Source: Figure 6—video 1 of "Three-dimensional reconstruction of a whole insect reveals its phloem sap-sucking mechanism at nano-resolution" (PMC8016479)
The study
The authors use serial block-face scanning electron microscopy to reconstruct the organs, muscles and mouthparts of first-instar nymphs of the brown planthopper, Nilaparvata lugens, a rice pest that sucks plant sap, and compare relaxed nymphs with nymphs frozen while feeding.

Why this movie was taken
The reconstructions are of fixed animals, so this movie shows a live adult N. lugens during feeding. The beak is a segmented labium with a groove that holds a thin bundle of four piercing stylets. It is a colour light-video of the insect from the side on a green plant piece (probably rice, not stated for this movie), against a dark background. No stain, genetic marker or treatment is described. Single panel; the first frame is a wider view and the last a closer one, so the magnification changes. A red scale bar is at lower right in the last frame, but its value is not readable. Frame interval and real duration are not given; about half of the frames are duplicates.

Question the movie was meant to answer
What do the body and mouthparts of a living adult do during feeding on a plant?

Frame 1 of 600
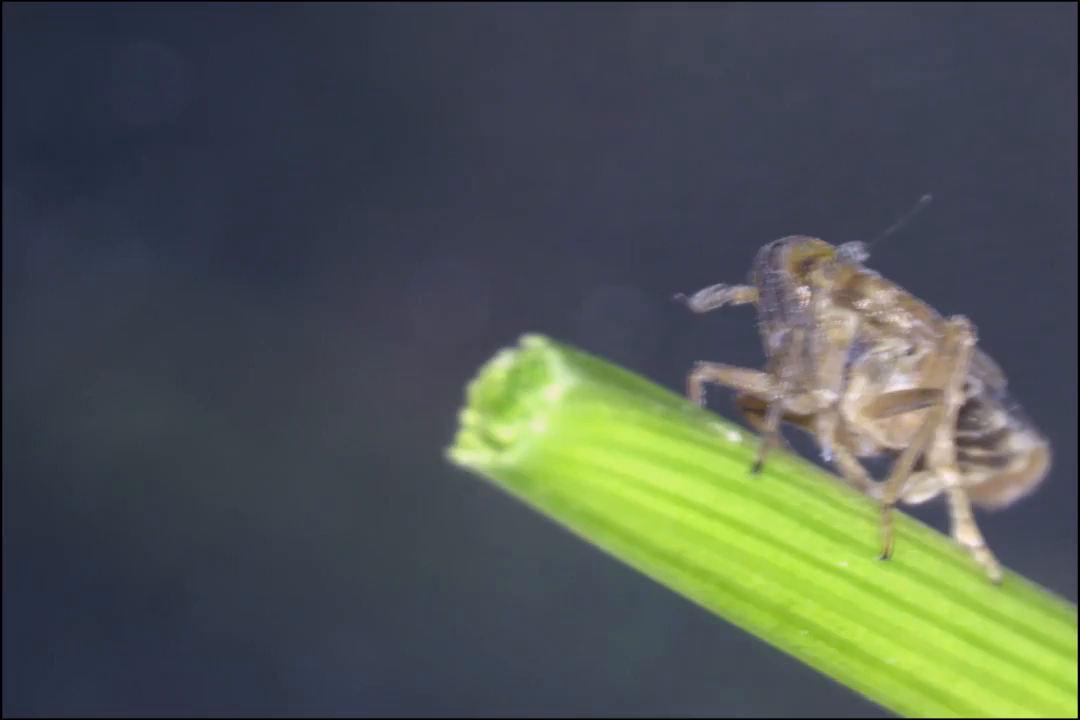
The brown planthopper lives on phloem sap, which it reaches through a beak built as a tool holder. The segmented labium guides a bundle of four stylets: in hemipterans generally, the outer mandibular pair helps pierce, while the inner maxillary pair interlocks to form a food canal and a narrower salivary canal. Muscles in the head move the stylets. Saliva hardens into a sheath around their path, and a cibarial pump helps control intake of sap that is already under pressure in the sieve tubes. Because the reconstructions come from fixed nymphs, this movie asks what the body and beak of a living adult do during feeding.

Here the adult stands on a cut plant piece, facing the cut end, with its legs braced on the surface and its front end held higher than its abdomen. That stance leaves room beneath the head for the labium to be brought down to the plant. A slender part with a bluish tip hangs behind the near foreleg and is probably the labium, but it is too small here to trace to the head, so neither probing nor sap intake can be established. The antennae, with their thick basal segments, are held out from the head; they probably serve to sense the plant. The lengthwise ribs of the plant suggest parallel veins, the likely location of the phloem it needs.

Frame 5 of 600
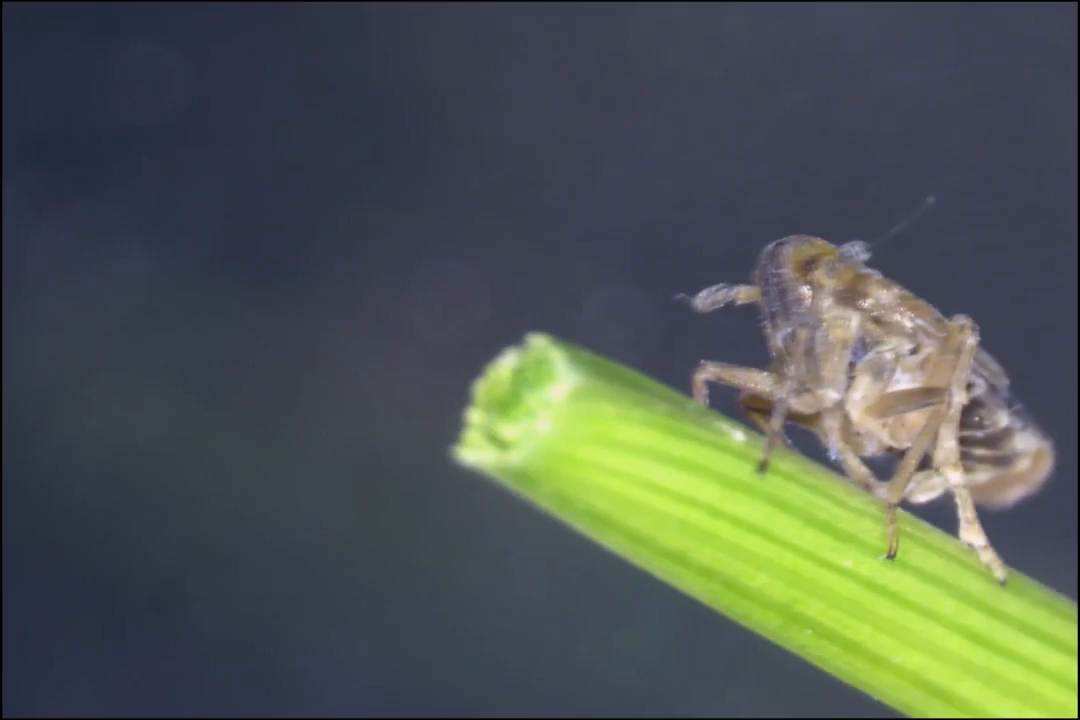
The planthopper holds its stance, with no step, probe or body movement that I can resolve. Insect and plant shift together by the same small amount, so the plant or camera moved and the animal did not walk. The tarsi keep their places on the ribbed surface, the antennae keep their angle, and the abdomen stays clear of the plant.

A steady grip fits an insect that is feeding, because slipping would strain stylets anchored in tissue, but a resting adult would look the same over so few frames. Stillness outside also says little about activity inside: stylet muscles and the cibarial pump work within the head capsule and could be active or idle here. The bluish-tipped part behind the near foreleg, probably the labium, also keeps its place, but its contact with the plant cannot be judged at this magnification, so feeding remains unproven.

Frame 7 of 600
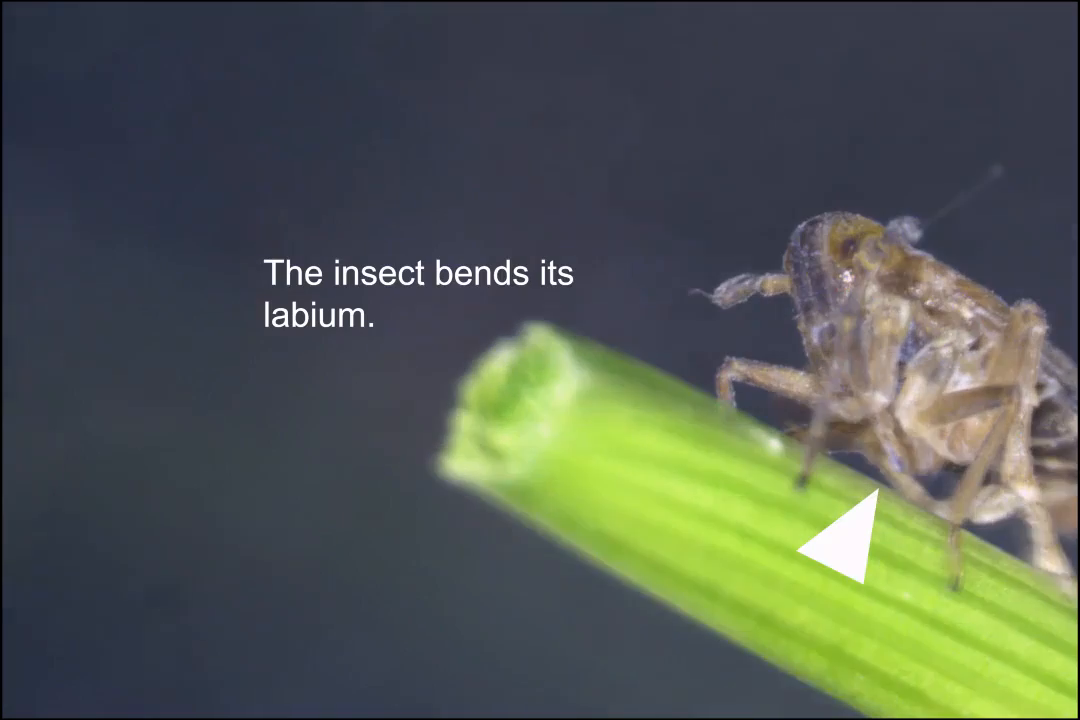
The authors now identify the behaviour: their caption says the planthopper bends its labium, and their arrowhead points to the narrow space between its underside and the plant, behind the foreleg. That places the beak under the thorax, where a slender, backward-slanting part approaches the surface, though overlapping legs still keep me from tracing its joints. I cannot see the bending itself, because the movie dissolves to a closer view here; the insect's apparent shift is that edit, and its stance is otherwise much the same.

In other hemipterans, the labium stays outside the plant while the stylets go in, and bending or telescoping lets the head come closer as they advance. Here, flexing at the segment joints, probably by muscles inside the labium, could set the tip against the plant or make room for stylet insertion. The caption supports feeding-related behaviour, but neither penetration nor sap intake is visible.

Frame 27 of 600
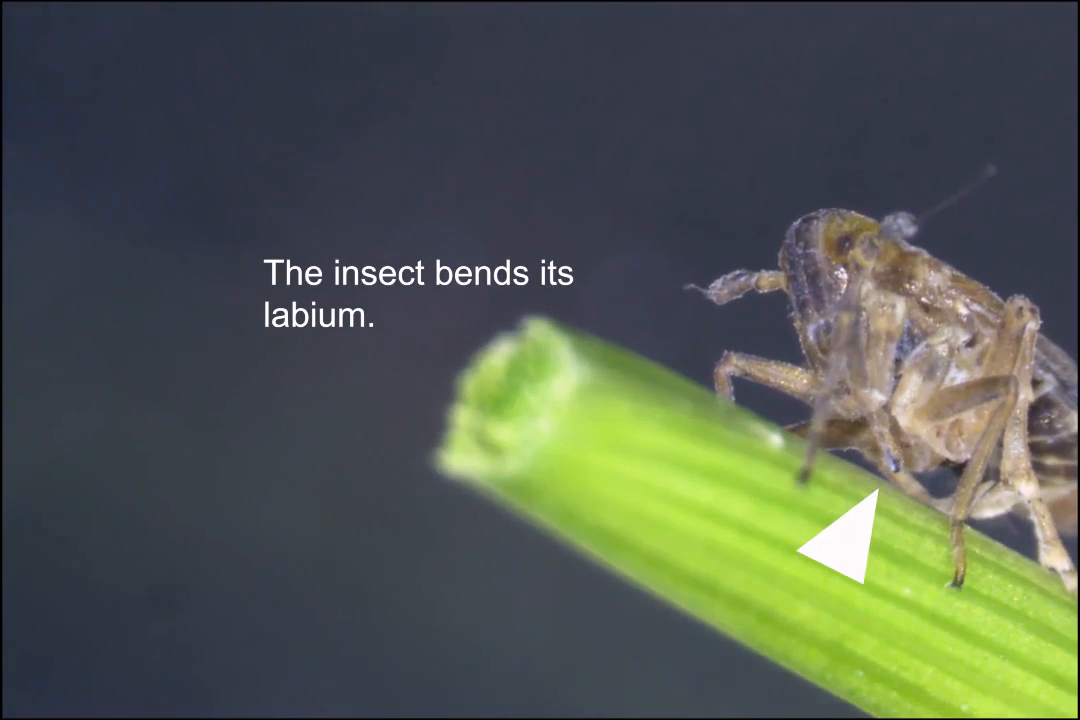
The planthopper is probably testing where to set its labium while its legs hold the body steady. With the dissolve finished, a slender part under the thorax, ending in a dark bluish tip, stands out just above the arrowhead. Its position and dark end fit the labium, whose apex is dark in planthoppers. The tip swings forward and slightly toward the plant, by roughly a fifth of the exposed length, so the part hangs more upright; it then eases about halfway back as the head tips slightly forward. The feet stay put throughout, and the head moves far less than the tip during the forward swing, so this is beak movement and not body sway.

Such motion probably comes from muscles at the labial joints, and may let the sensory hairs known on the labial tip of related insects test the surface before the stylets commit. In two other planthoppers the beak rotates forward from rest until it stands nearly perpendicular to the plant (PMC4890751, PMC9505962), and this swing goes in that direction. I see no sharp fold yet, and a leg behind the tip hides whether it touches the plant, so stylet insertion is still unproven.

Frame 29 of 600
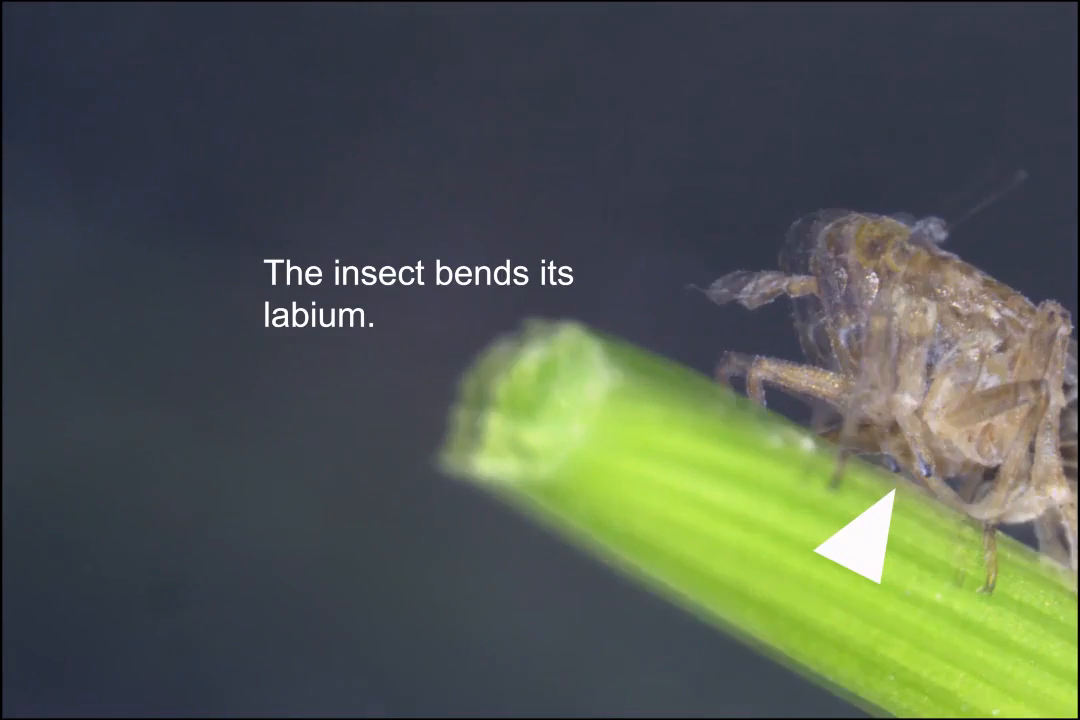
The planthopper holds its feeding stance and shows no new labial bend. Its head, antennae, feet and dark labial tip all shift together with the cut plant end, by nearly the same amount. The animal has therefore not stepped, and its beak has not swung relative to its body. The doubled outlines, including two dark tips beneath the thorax, are two positions blended in one frame, not a second beak or rapid probing.

If the plant itself was moved, the legs probably kept the head and labium in register with the surface, which would protect stylets from being bent if they were inserted. A camera shift or an edit would look the same, so this is not a test of grip strength. The unchanged posture fits a pause between beak adjustments or a continued hold, while stylet movement and sap intake remain hidden.

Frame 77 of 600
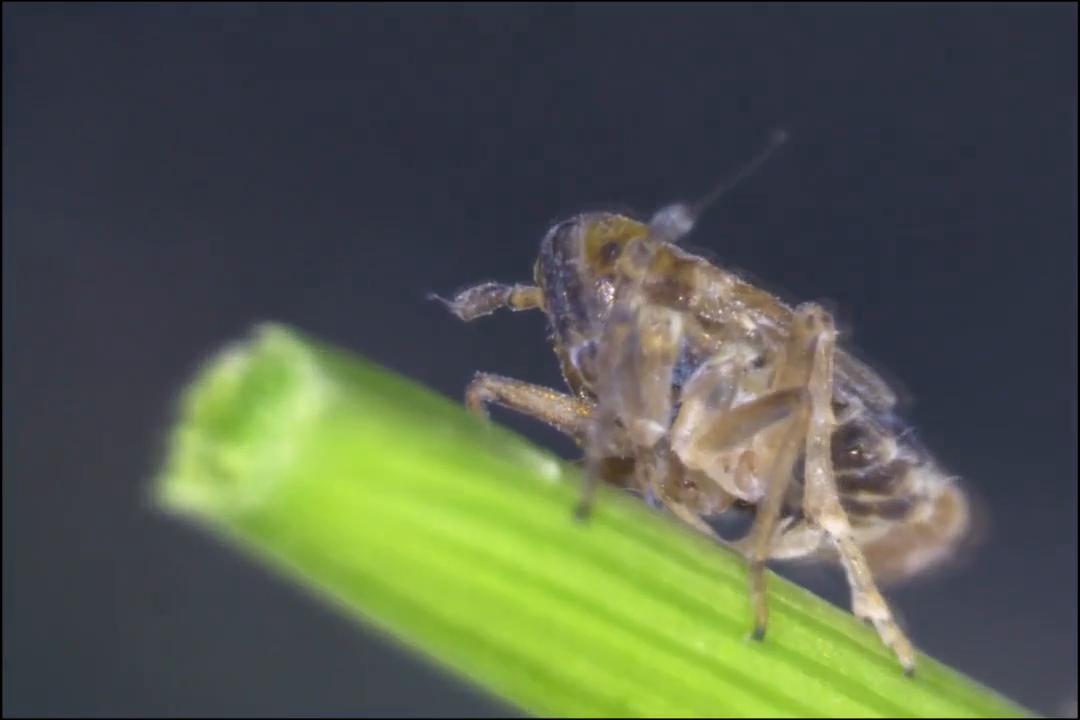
The planthopper bends its labium against the plant, the act the authors' caption names. At the start of the interval the tip swings forward and down until it reaches the plant's edge, where it stays until a dissolve. In the next shot the labium stands still more upright. Then, while the plant and all visible feet hold still, the body lifts slightly and next pitches forward and down in one quick step, by about an eighth of the labium's exposed length, and the labium beneath it looks shorter, until only a small bluish patch shows at the surface.

A tip set against the plant under an advancing body is what folding at the labial joints would produce, and the authors' animated model has muscles of the second and third segments bend the labium before the stylets dig in. In a plant-feeding stink bug, an elbow-like labial bend lets the head come down as the stylets go in (PMC7469201). Blur and the forelegs hide the fold itself, so part of the shortening could be loss of focus. The later enlargement is a closer view, not a lunge. The abdomen, now fully in view, is held off the plant with no resolved pulsing and no honeydew drop, so sap intake remains unproven.

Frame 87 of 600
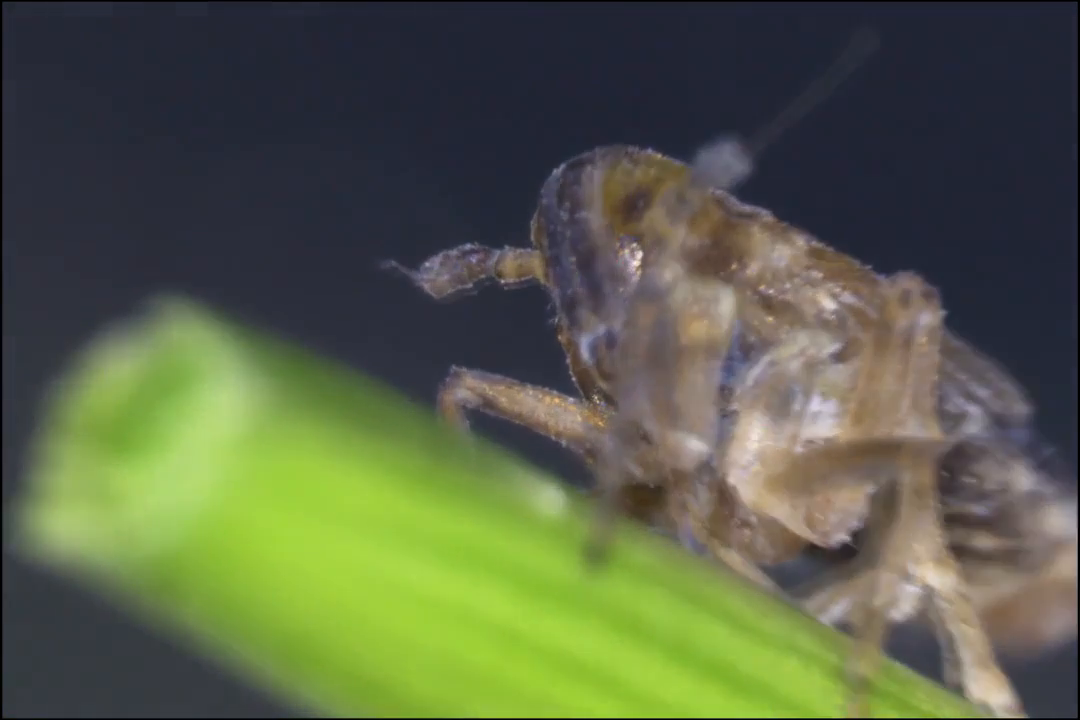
The planthopper keeps its feeding stance, with no new bend of the labium, step or antennal sweep. Its head, antennae, leg joints and the plant all enlarge together in a smooth zoom, so the body has not moved closer to the plant. Focus falls off at the cut end and on the nearest leg, which makes that foot unreliable for judging grip.

The face is now larger and narrows downward behind the forelegs, toward where the labium should arise. In hemipterans generally, the muscles that open the cibarial pump are anchored inside the front of the head, on its stiff cuticle. The pump could therefore be working without any visible movement of the face, and this stillness neither supports nor rules out sucking. The forelegs still cover the labium's path to the plant, and the abdomen is partly leaving the view, so honeydew, an outward sign of intake, would now be harder to catch.

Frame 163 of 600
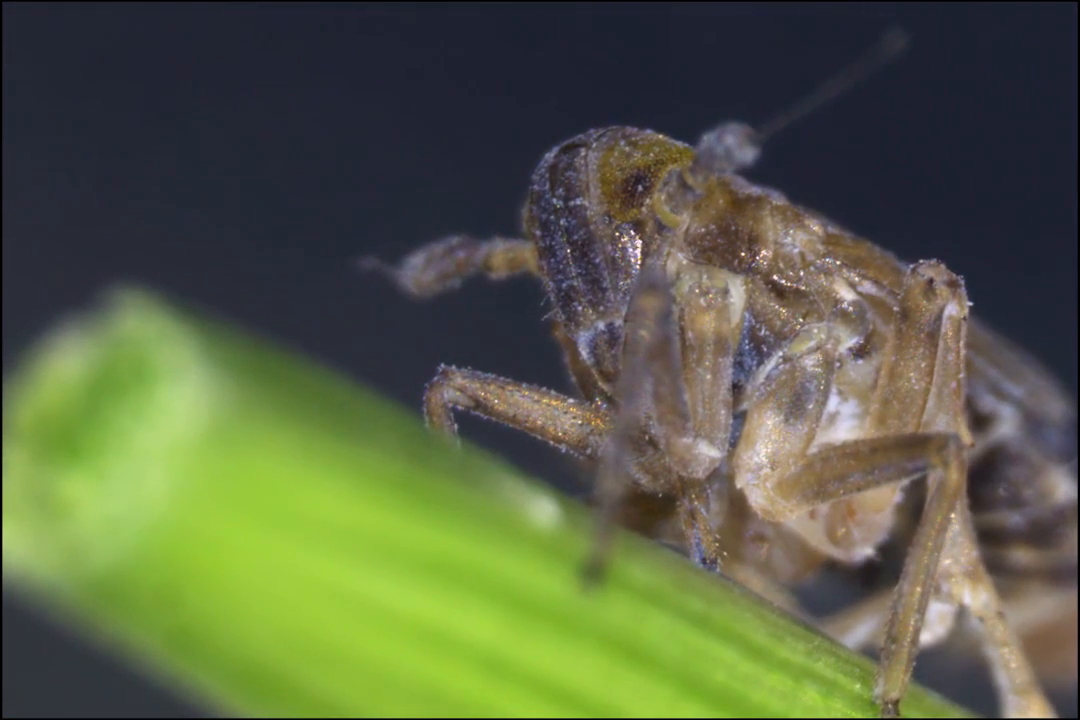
The planthopper keeps its braced feeding stance with no step and no labial bend, but it is not quite motionless. Once the zoom ends and focus settles on the near side of the body, the head and body sway slightly back and then forward again, the forward antenna sinks a little, and the hind knee shifts by small amounts. The near rear-placed leg is now readable: its foot rests on the ribbed surface and stays there, which supports the steady hold that was uncertain at the last note. Planthopper feet generally grip with claws and an adhesive pad, so little visible leg work would be needed.

Lengthwise ridges now stand out on the face. This stiff cuticle continues down to the clypeus, the plate where cibarial pump muscles attach in hemipterans, so pumping could proceed without the head changing shape. A short, bristly part with a bluish end reaches the plant behind the foreleg. It occupies the same place as the bluish labial tip seen before the zoom, so it is most likely the labium's end portion, the rest being hidden by the forelegs. Stylet insertion and sap intake remain unproven.

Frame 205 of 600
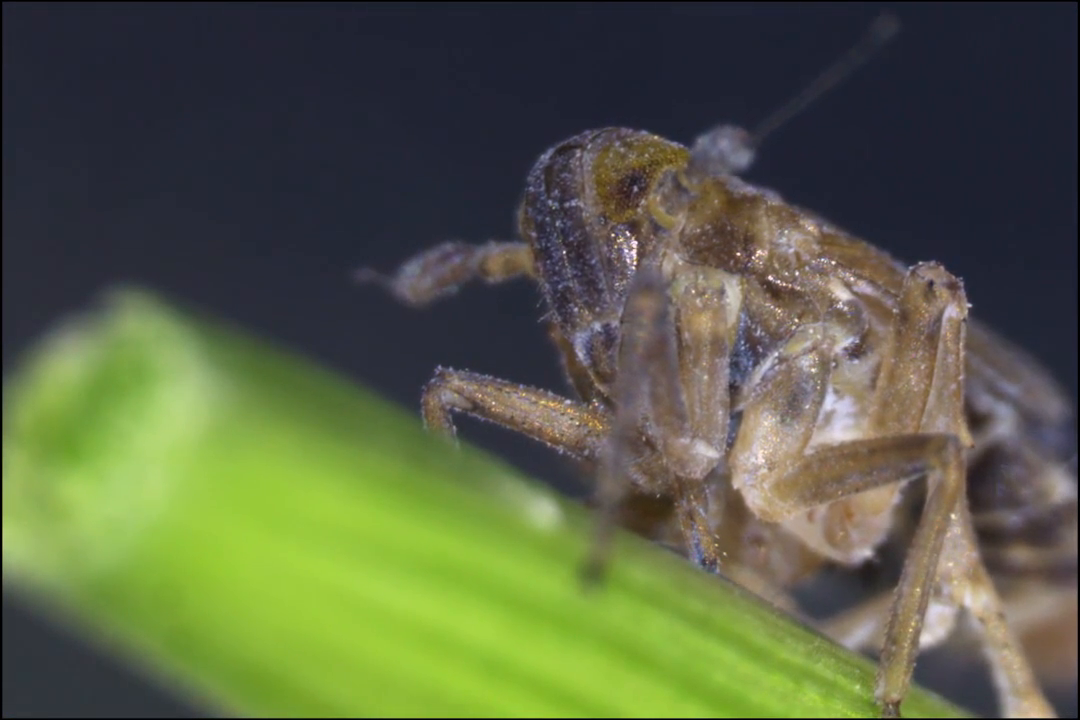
The planthopper now tips its head forward in a few small, separate nods over a fixed foothold. The face and eye advance and sink very slightly, and between nods they hold their new place instead of swinging back, so this is a creeping forward tilt and not a repeated rocking. The cut plant end and the rear-placed foot stay put, so the animal itself is moving, not the camera or plant. The forward antenna sinks steadily and by more than the face does, while the rear antenna's long tip rises, drops back and rises again on a base that barely changes height. The antennae are therefore probably also moving on their own joints.

Neck muscles or slight flexing of the front legs and thorax could tip the head, since the upper face advances more than the clypeus and the clypeus more than the bases of the forelegs. The bristly part at the plant surface, probably the labial tip, barely shifts, so the labial joints would have to flex to absorb the nod. Such tilting might press the beak down or accompany stylet thrusts, but balance adjustment would look similar. I cannot see stylets penetrating or sap being taken up.

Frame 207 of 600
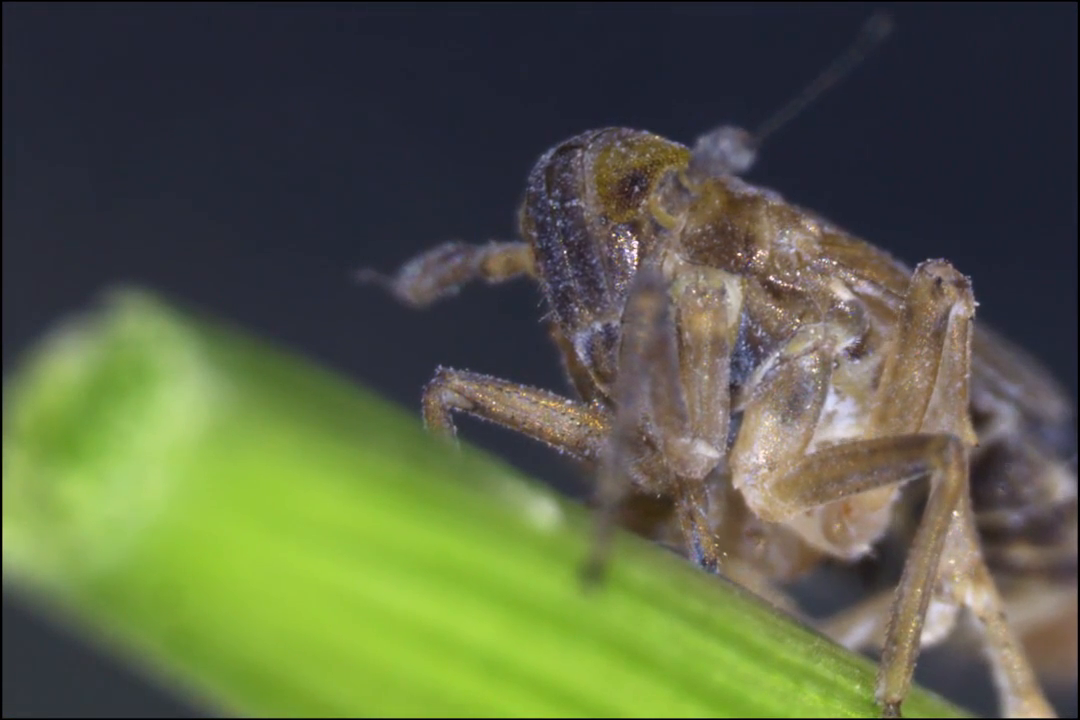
The planthopper now makes a small adjustment of its hind leg while the head and front of the body hold still. The raised hind knee shifts slightly backward and up, mostly at the start of this short interval. The face, antennae, foreleg and the near leg's foothold barely move, so the nodding noted before has paused. The steady near foot, which I had called rear-placed, appears to belong to the middle leg, because the raised hind leg lies behind it.

The shift probably comes from small changes at the base of the hind leg, with the knee, far from that pivot, showing them most. In planthoppers generally, large thoracic muscles drive the hind legs for jumping, but this slight movement looks like a postural correction, with no sign of a launch. Slight body rocking could also carry the leg passively; its foot is out of view. The bristly part at the plant surface stays in place, so I see no new beak movement.

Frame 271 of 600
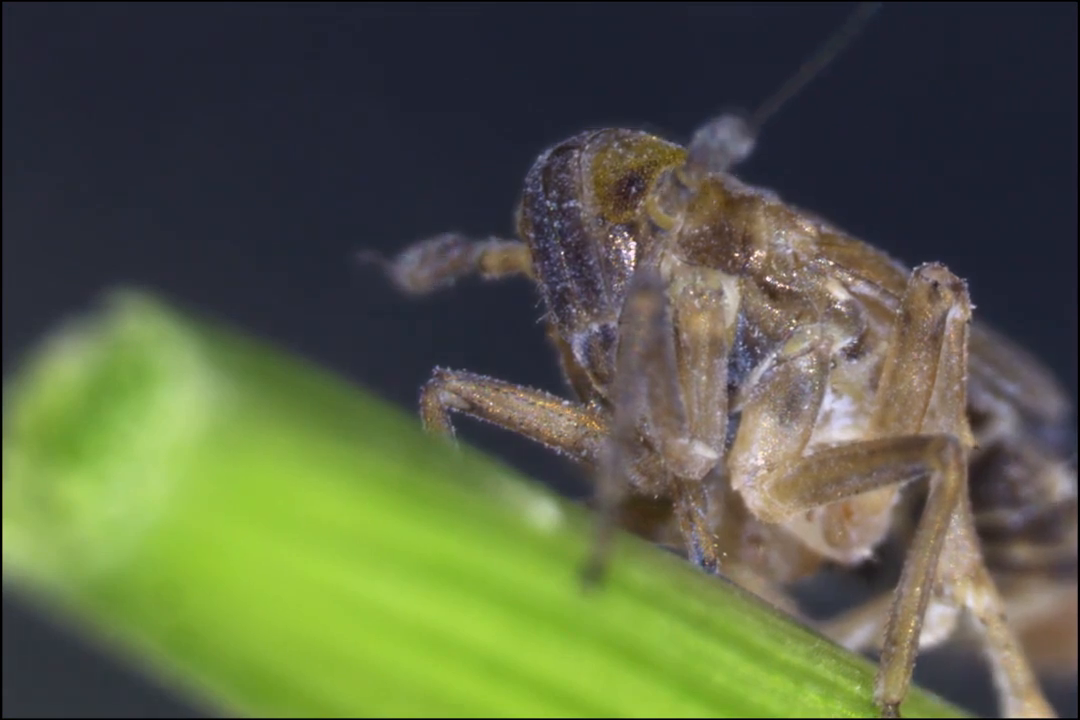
The planthopper lifts both antennae late in this interval, while its head and feet stay nearly still. The thick basal part of the forward antenna swings up toward level. The rear antenna begins to rise slightly earlier, and its long flagellum goes up with it. During the earlier nod one antenna sank as the other rose, as a tipping head would carry them; here both rise on a face that barely tilts, so the antennae are probably moving at their own joints.

In insects generally, muscles in the head swing the first segment, and muscles inside that segment move the second. In planthoppers, the swollen second segment bears olfactory plaque organs, so the lift may resample odour or air movement, though it could be a simple postural change. The hind knee also eases slightly forward and down, partly undoing its earlier shift. The middle foot and the bristly part at the plant surface stay put, so I see no labial bend or evidence of sap intake.

